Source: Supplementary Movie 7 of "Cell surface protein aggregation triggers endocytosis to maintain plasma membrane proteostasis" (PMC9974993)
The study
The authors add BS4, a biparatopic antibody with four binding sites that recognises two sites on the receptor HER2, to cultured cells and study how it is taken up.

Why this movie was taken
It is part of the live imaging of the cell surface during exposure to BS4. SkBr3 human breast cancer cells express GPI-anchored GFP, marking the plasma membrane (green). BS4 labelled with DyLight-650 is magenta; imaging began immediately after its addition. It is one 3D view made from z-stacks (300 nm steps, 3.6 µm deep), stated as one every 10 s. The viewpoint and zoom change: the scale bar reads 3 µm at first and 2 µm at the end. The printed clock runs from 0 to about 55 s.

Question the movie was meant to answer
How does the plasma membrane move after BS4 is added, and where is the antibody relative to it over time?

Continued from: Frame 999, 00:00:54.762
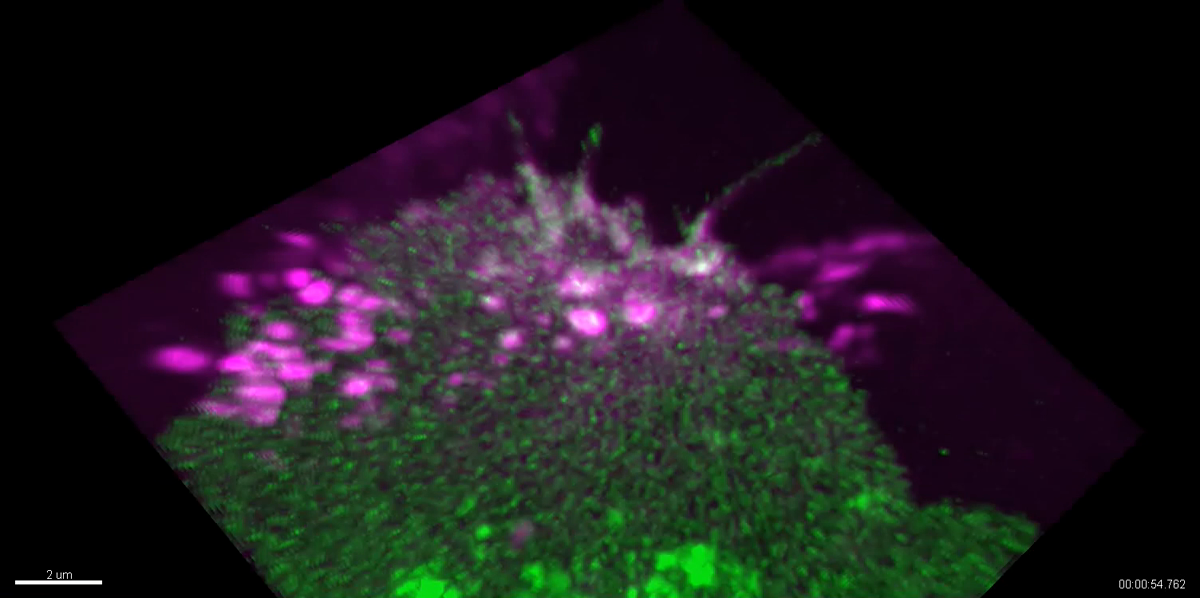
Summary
SkBr3 cells carry abundant HER2, which four-site BS4 can bridge, while cortical actin shapes the membrane reported by GPI-GFP. Each clock second is one 10 s stack, so the movie covers about nine minutes. The cell's edge ruffles, folds into a cup and breaks down, leaving antibody-rich bodies behind. An early marginal fold shrinks to a spot and is gone by about 160 s. BS4, first displayed at 200 s, already lies unevenly over the surface. From about 240 to 300 s, the margin at the same stretch of edge rises as a wall spanning nearly the whole stack, with BS4 across its face at 300 s. The wall gains a second arm and curls between 310 and 330 s, rings a hollow about 2 µm wide by 360 s, narrows it to about 1.3 µm at 370 s and pleats over it at 380 s. By 540 s the margin has withdrawn to thin spikes, while BS4-rich bodies up to about 0.9 µm remain behind. Branched actin probably drives the folding.

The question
The movie answers this largely. The membrane's movement is clear: a ruffle rises (28.386), curls (32.820), forms a narrowing cup (37.024) and withdraws (54.762). Antibody position is known here only when BS4 is displayed: over the surface at 200 s, on the wall at 300 s, in the fold and basal ridge at 380 s, and then continuously in the gathering bodies to the end. A companion projection of the same field (Supplementary Movie 6) fills the gaps: BS4 is on the marginal fold from time zero, follows the ring, and stays in rounded bodies to 15 minutes, when the lamella has spread flat again. That persistence favours internalised macropinosomes over open folds. Sealing and scission are still not resolved; the late gaps in the cup are seen from beneath, and thresholding and clipping obscure its rim. Another biparatopic HER2 antibody was reported to enter mainly through clathrin (PMC7551206), so shape alone does not settle the route.

The movie has no period before antibody, so it cannot show that BS4 triggers ruffling. In the study's before-and-after movie, one cell's margin moves as much before BS4 as after, so BS4 more likely rides ruffles the cell already makes. With a Rac1 inhibitor, margin movement in one cell falls almost to the measurement noise, which supports Rac-driven actin as the motor.

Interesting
1. The flank's bright BS4 patches lack matching GPI-GFP, whereas the bodies near the ruffle keep some. Many patches stand above or beyond the thin lamella, and GFP-negative, BS4-labelled cells adjoin this one, so an overlapping neighbour is the likelier source; HER2 clusters that exclude GPI-anchored proteins remain possible. Confidence is moderate. Imaging isolated cells with a second membrane dye and tagged HER2 would test this.

2. Bright interior GPI-GFP bodies carry little BS4. In the companion projection they form a persistent network deep in the cell, which fits internal GPI-GFP pools better than dorsal folds that antibody reaches poorly. The difference is clear, its cause only probable. A surface-only anti-GFP label, with endosome and Golgi markers, would separate these.

3. The early fold and the later large ruffle arise at the same stretch of margin in the fixed-view projection, and the spur beside it outlasts the ruffle. This may be one recurrent actin-active site, with the spur supported by separate bundled actin. Confidence is moderate for the site and low for its cause. Longer imaging of actin, Arp2/3 and fascin, before and after BS4 and with Arp2/3 inhibition, would test it.

